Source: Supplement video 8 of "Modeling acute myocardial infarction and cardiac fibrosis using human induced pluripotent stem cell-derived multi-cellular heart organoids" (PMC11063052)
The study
The authors grow two kinds of 3D organoid from human induced pluripotent stem cells: cardiac organoids (COs, mostly cardiomyocytes) and heart organoids (HOs, containing cardiomyocytes, fibroblasts and endothelial cells). They expose them to chemical ischemia (50 µM cobalt chloride in glucose-depleted medium), or to that followed by 72 h in medium rich in glucose and calcium (ischemia-reperfusion, IR), and compare them with controls.

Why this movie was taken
It appears to belong to the calcium transient recordings of whole living organoids. Green is calcium fluorescence, brighter when intracellular calcium rises; the indicator is not named in the main text. Single field, no labels, no clock and no scale bar. The paper says calcium fluorescence was monitored over 20 s for the beating analysis; the timing of this file is not stated. The caption gives only the video number. From the file order these are probably HOs, either under ischemia or untreated controls, but organoid type and treatment are unsure.

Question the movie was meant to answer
Do the organoids show calcium changes and movement over time, and with what rhythm, size and spatial pattern?

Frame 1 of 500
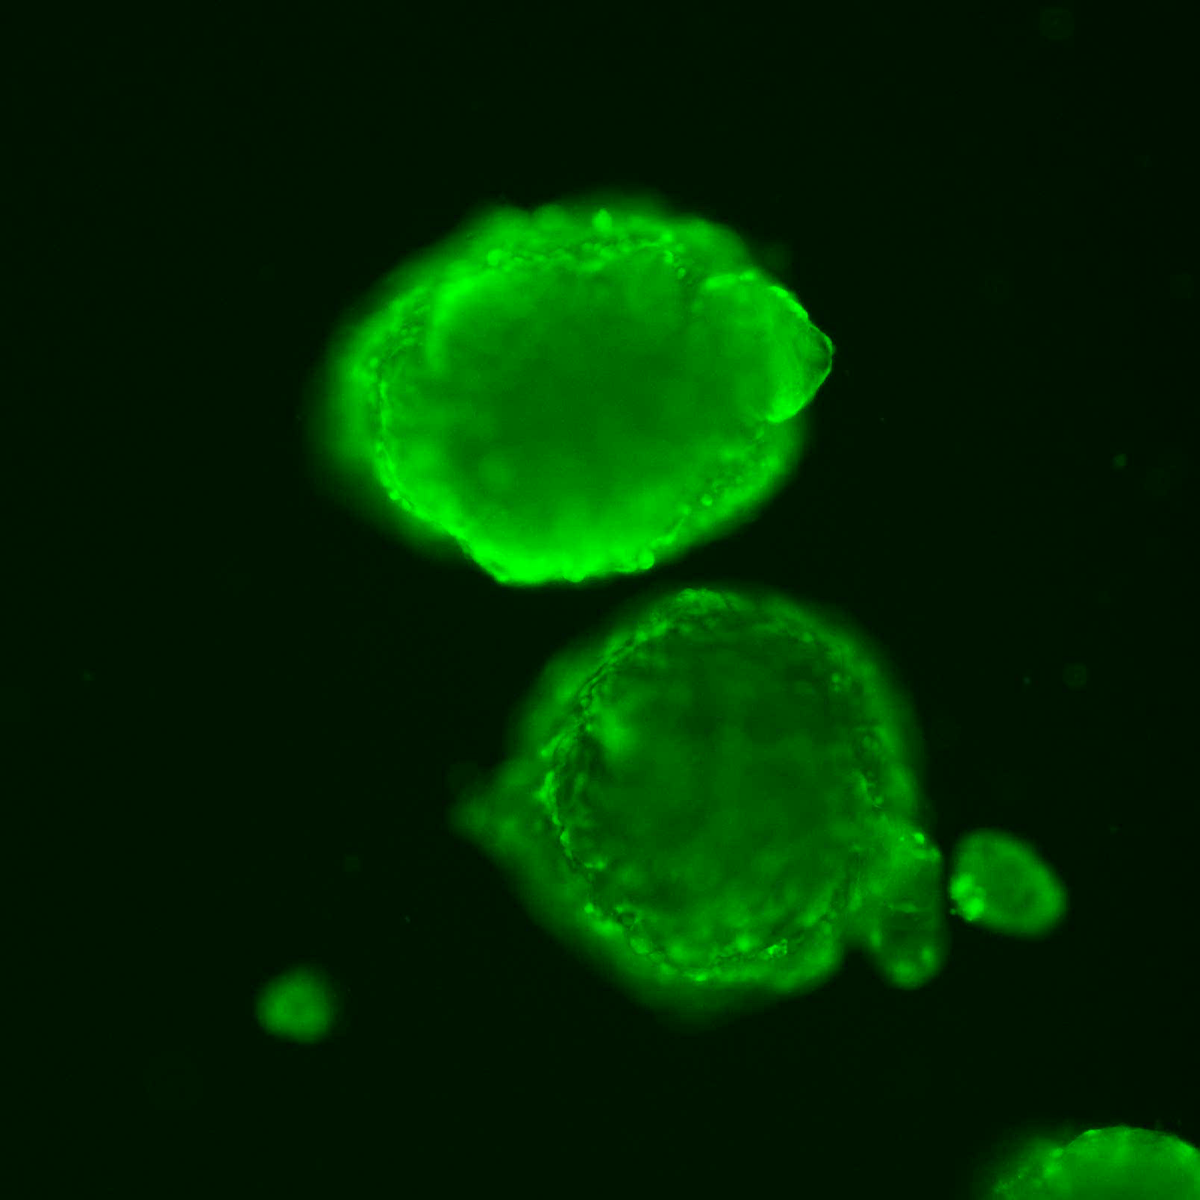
These are living heart organoids, spheres of iPSC-derived tissue in which cardiomyocytes are probably mixed with fibroblasts and endothelial cells. In cardiomyocytes generally, an action potential opens L-type calcium channels, and the entering calcium triggers a larger release from the sarcoplasmic reticulum through ryanodine receptors. Calcium binds troponin C, the myofilaments shorten, and SERCA and the sodium-calcium exchanger clear it again. Gap junctions pass the excitation on, so a well-coupled organoid should flash and twitch as one, while separate organoids keep their own pacemakers. The recording tests whether that cycle runs here. Ischemia would be expected to weaken it, because ATP shortage slows calcium pumping and contraction.

Two large organoids, part of a third and two small free aggregates all hold indicator, so their cells have taken it up. The oval organoid is brighter than its rounder neighbour. It may be caught in a transient, or it may have higher resting calcium, more dye or thicker tissue; one frame cannot separate these. Both have a bright, granular cell-rich rim around a dimmer centre, which could reflect a cavity or poor dye penetration as easily as lower calcium. Buds protrude from both, probably local outgrowths or partly fused aggregates that may or may not be electrically coupled. Beating cannot yet be judged.

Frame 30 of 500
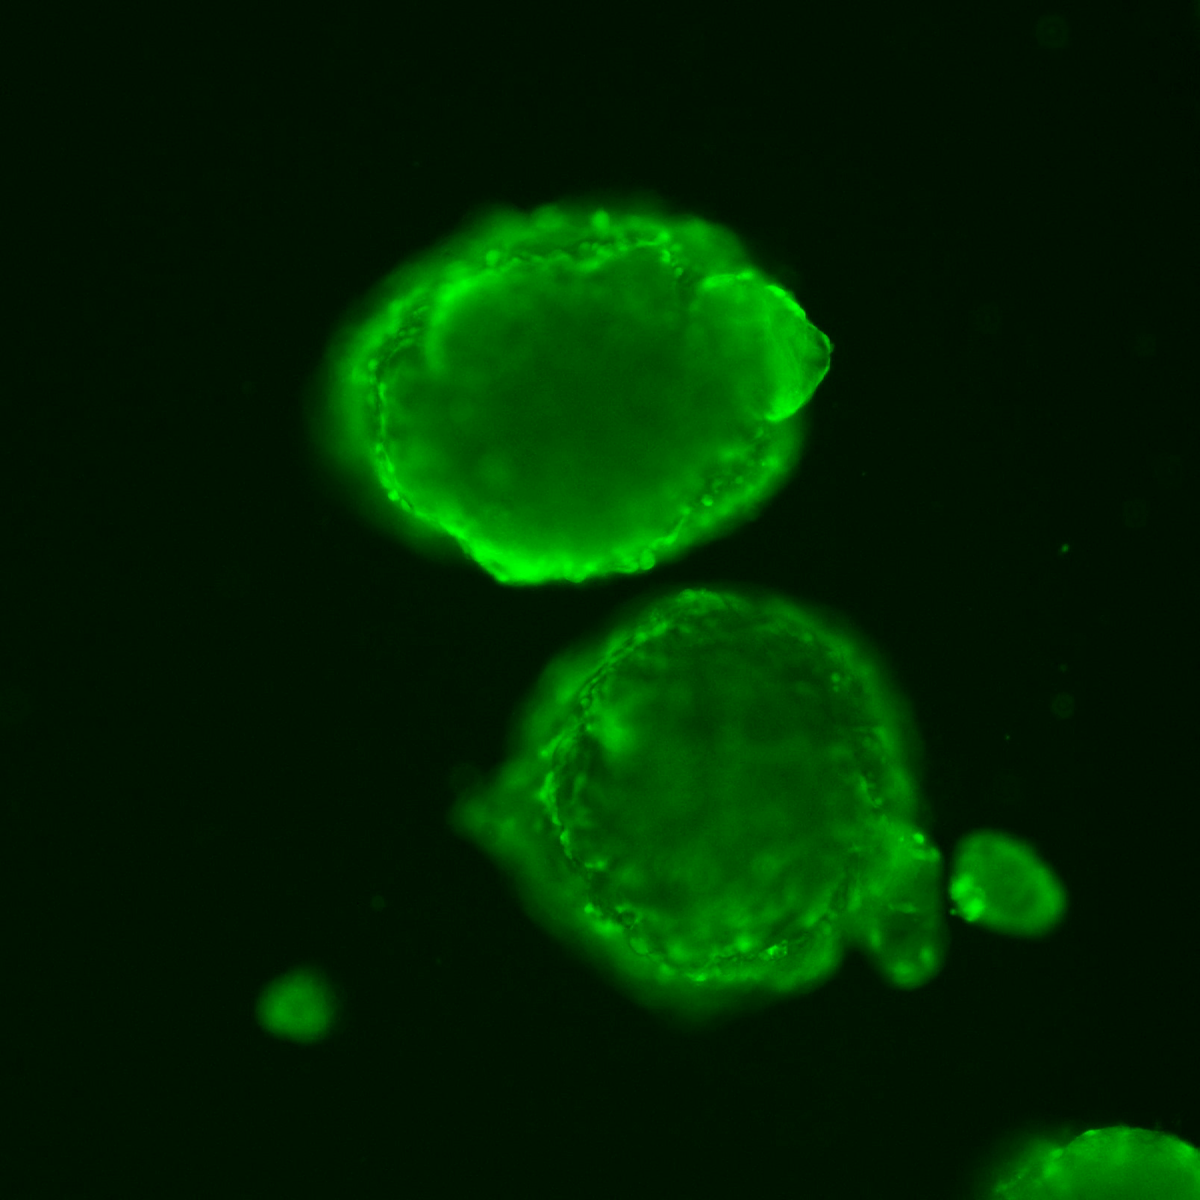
Each organoid is firing calcium transients on its own schedule, so their cardiomyocytes are excitable and still cycling calcium. The oval organoid was already in a transient at the start and has since dimmed, which settles part of the earlier question about its brightness. The round organoid then lit up across its rim and centre within a few frames of frame 11, had lost half its signal by about 24 and was near baseline by 27-29. Rise faster than decay fits abrupt sarcoplasmic reticulum release followed by slower clearance, probably by SERCA and the exchanger. Its near-uniform flash suggests well-coupled cells, although the centre's share may be out-of-focus light.

The round organoid also contracts. Its whole body turns in place by about 2°, starting a few frames after calcium rises, and swings back as calcium falls. That delay is expected of excitation-contraction coupling, and the turn probably reflects uneven shortening. The oval organoid's bud shifts and returns with its own transient too.

The bud on the round organoid's flank rides with this turn but stays dim, so it is probably uncoupled or poor in cardiomyocytes. The adjacent free aggregate peaked earlier, while the other small one flashed twice, consistent with separate pacemakers. The partly visible organoid fired alongside the round one, possibly by chance. Treatment remains unclear.

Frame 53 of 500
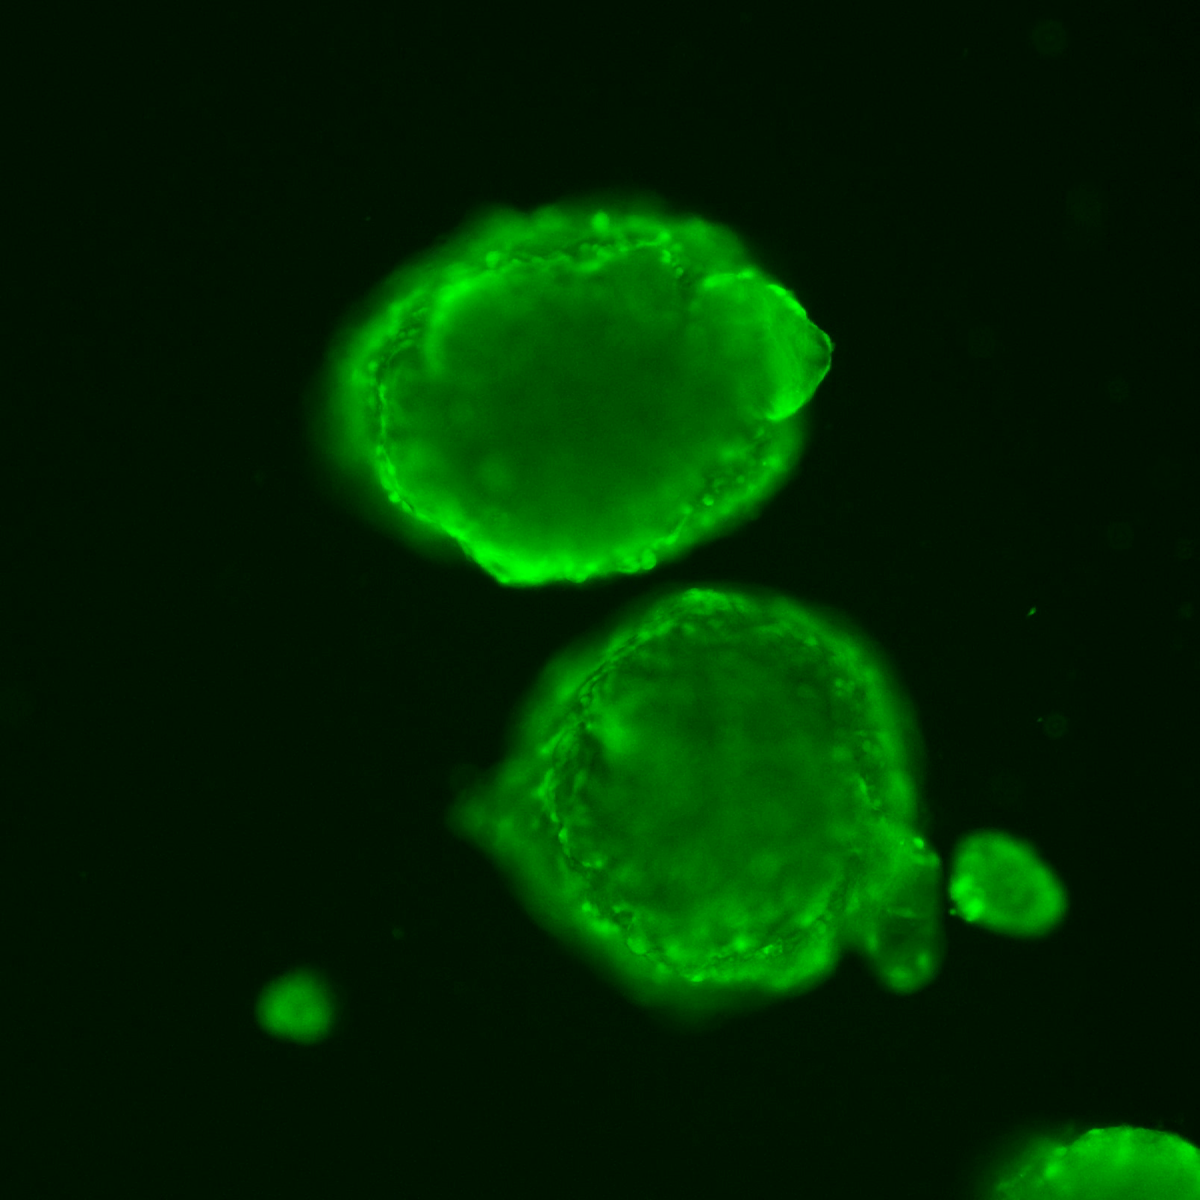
The organoids have each completed another calcium cycle, so the transients are recurring beats rather than isolated releases. The oval organoid fires first, near frame 33, and the neighbouring free aggregate follows about two frames later. Both hold high calcium when the round organoid lights up near 43, then fall together with it or just before it. That order repeats the earlier sequence without the tissues merging into one rhythm, as expected if each keeps its own pacemaker.

The round organoid goes from rest to bright within about four frames and has lost more than half its signal by the end, again fitting fast release and slower clearance. Its response is less uniform than I suggested: the rim facing the free aggregate brightens more and clears about a frame later than the opposite rim, perhaps because it holds more cardiomyocytes or clears calcium more slowly. The body again turns by nearly 2°, reaching its largest angle near 48-51 while calcium is still high. Its attached bud swings with it but again barely responds, strengthening the case that it is uncoupled or poor in cardiomyocytes. The smallest aggregate fires twice, about fifteen frames apart, so its pacemaker runs faster.

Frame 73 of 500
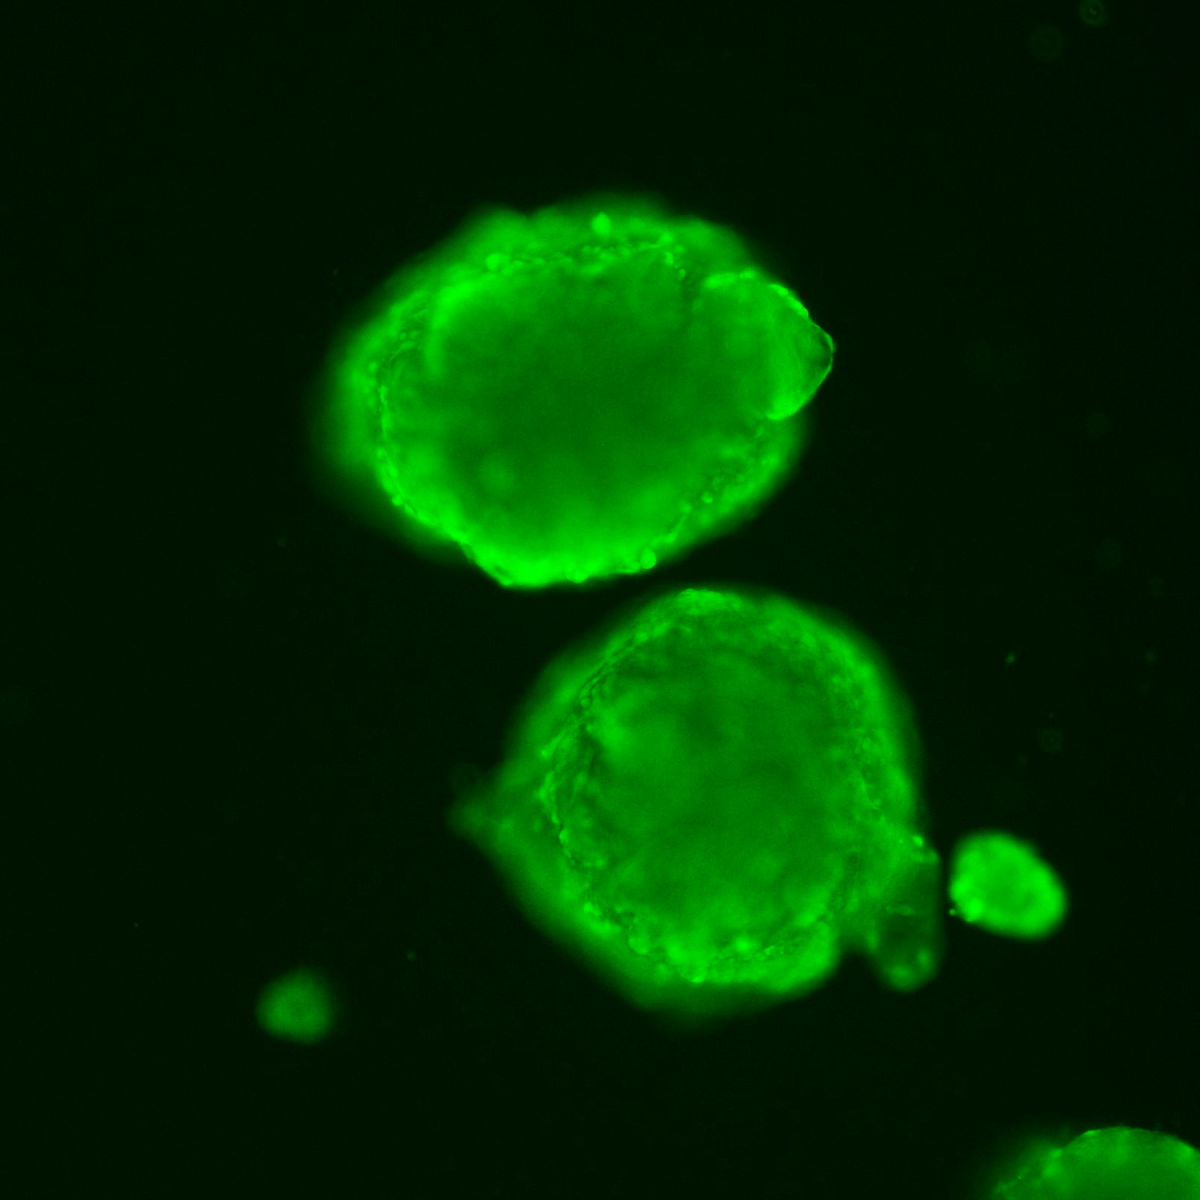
The large organoids go through a quiet phase and then beat again, and the timing between them is shifting. The round organoid sits at resting calcium until about frame 71, then lights up within roughly three frames, as expected of calcium release triggered by a conducted action potential. The free aggregate and the oval organoid have fired only a few frames earlier, near 67 and 69, so the round organoid's lag has shortened sharply. Its pacemaker probably runs faster, which argues against the oval organoid driving it. The partly visible organoid is still at rest, or only just beginning to rise, at 73.

The smallest aggregate fires alone around frames 62-66, keeping its faster rhythm. In the round organoid, the rim toward the free aggregate again brightens most while the attached bud stays dim, so this spatial pattern is reproducible.

The round body swings back from its last turn by about 56, as its calcium clears, and begins to turn again as calcium rises at 72-73. Contraction therefore follows each transient rather than drifting independently of it.

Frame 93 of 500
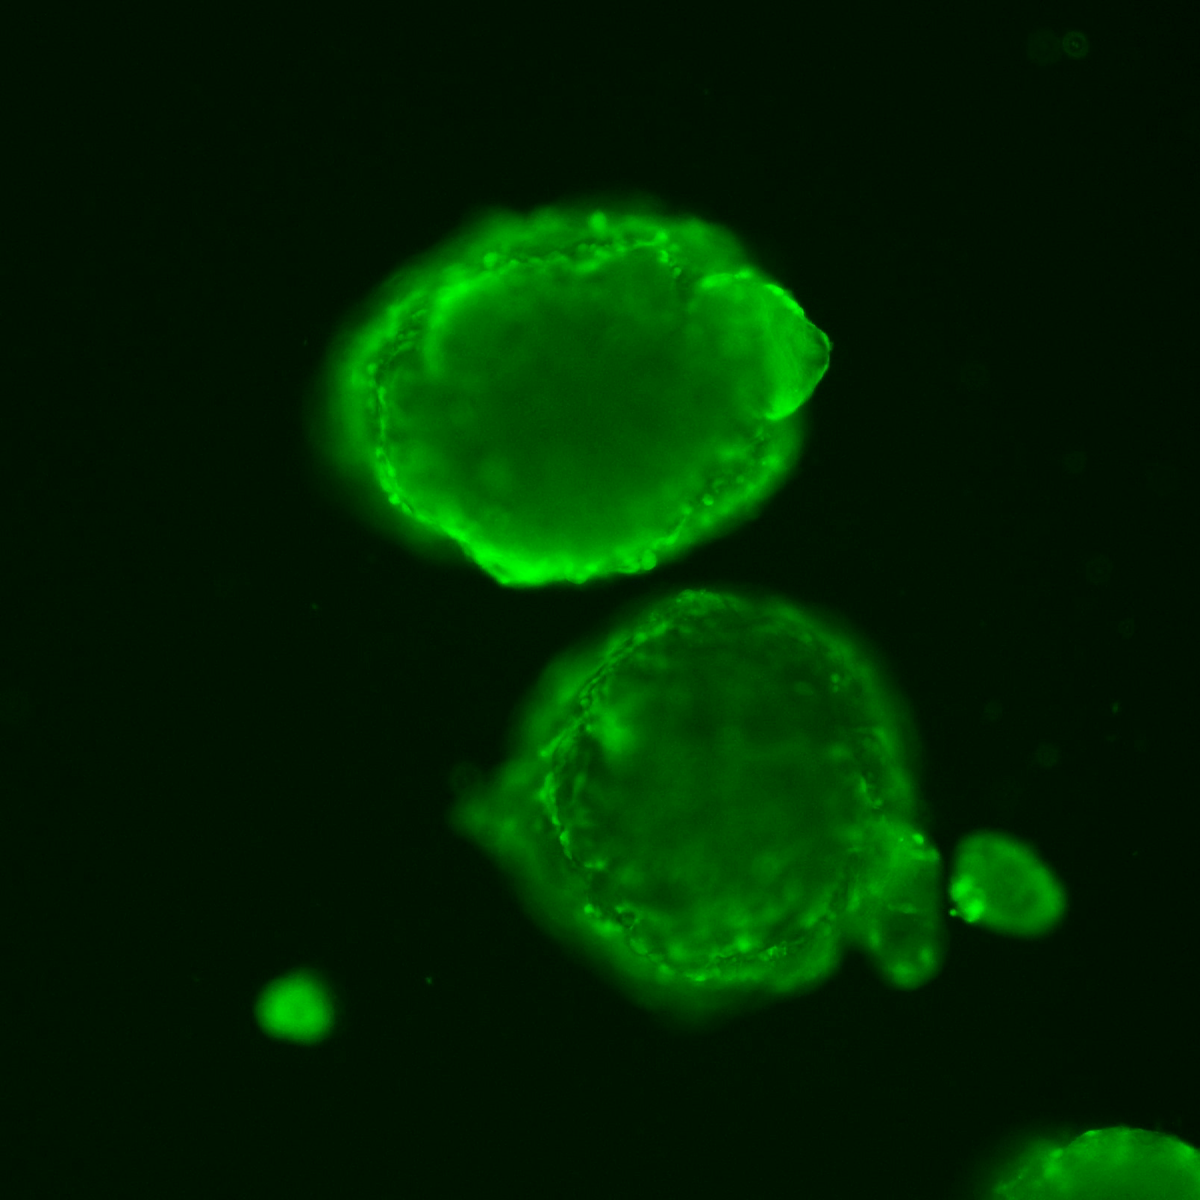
The organoids are now mostly clearing calcium, returning to rest after their last beats. The round organoid peaks near frame 76, loses most of its signal by about frame 86 and is at baseline by frame 90. The oval organoid and free aggregate fired earlier yet reach half-decay at about the same time, near 84-85, so their transients last longer: about 15 and 18 frames at half height against 11 in the round tissue. Slower SERCA or exchanger removal, or longer action potentials, could prolong them.

The partly visible organoid brightens by about frame 76, a couple of frames behind the round one, so it keeps a similar rhythm, although this does not show that the two are coupled. The smallest aggregate fires at about 76-79 and again at 90-93, keeping its faster pace.

A patch inside the round organoid's rim and granules on the free aggregate stay bright as surrounding tissue dims, probably non-cycling or dye-rich cells. The round body turns by about 2°, holds that angle while calcium is high and is back by about 86-88. The oval organoid also shifts and returns with its own transient, so its cardiomyocytes shorten too, on top of a slow drift.

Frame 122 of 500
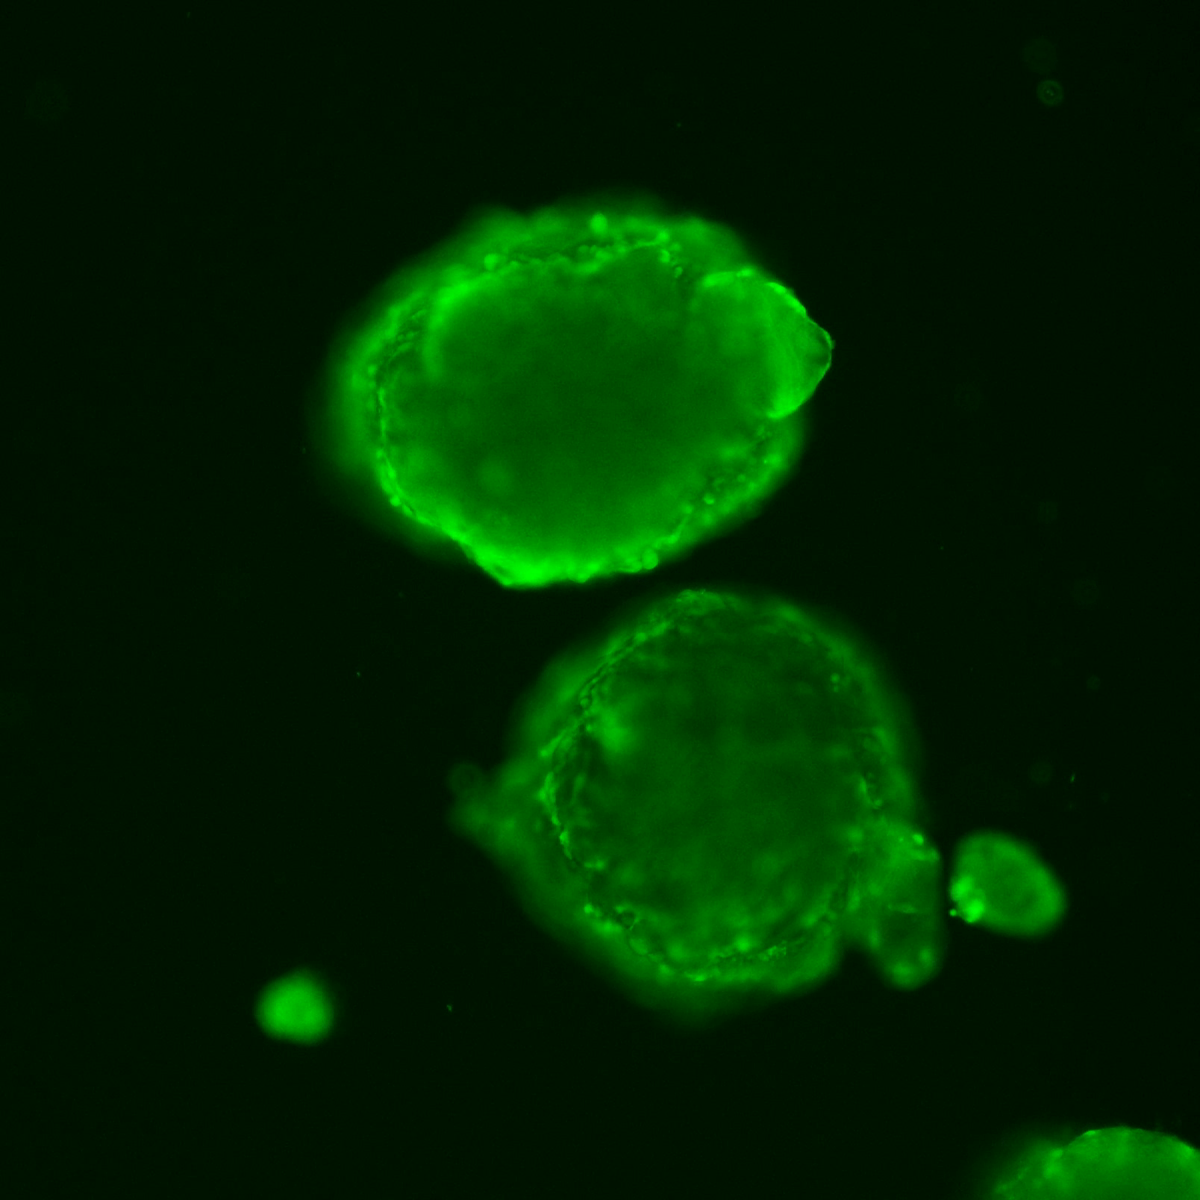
The organoids complete another beat, but the order has changed: the oval organoid now fires after the round one instead of before it. The free aggregate leads, bright by frame 98, the round organoid is well lit by 102-103, and the oval one follows by 104-105. This reversal is strong evidence that the two large organoids run on separate pacemakers, with the oval one slower.

The partly visible organoid again follows the round one. The smallest aggregate fires near frames 93, 107 and 122, about twice for each round-organoid beat.

Clearance also differs. The round organoid has lost half its calcium signal by about frame 112, whereas the free aggregate stays high from 98 to beyond 112 and reaches that point near 118, probably through longer action potentials or slower calcium removal. By frame 122 the round tissue is back near its frame 93 level and the others are close to theirs, so no calcium visibly accumulates between beats. The round body turns by about 2° while its calcium is high and is back by about 116. Its flank bud stays dim and moves only with that turn, so the bud is carried rather than contracting itself.

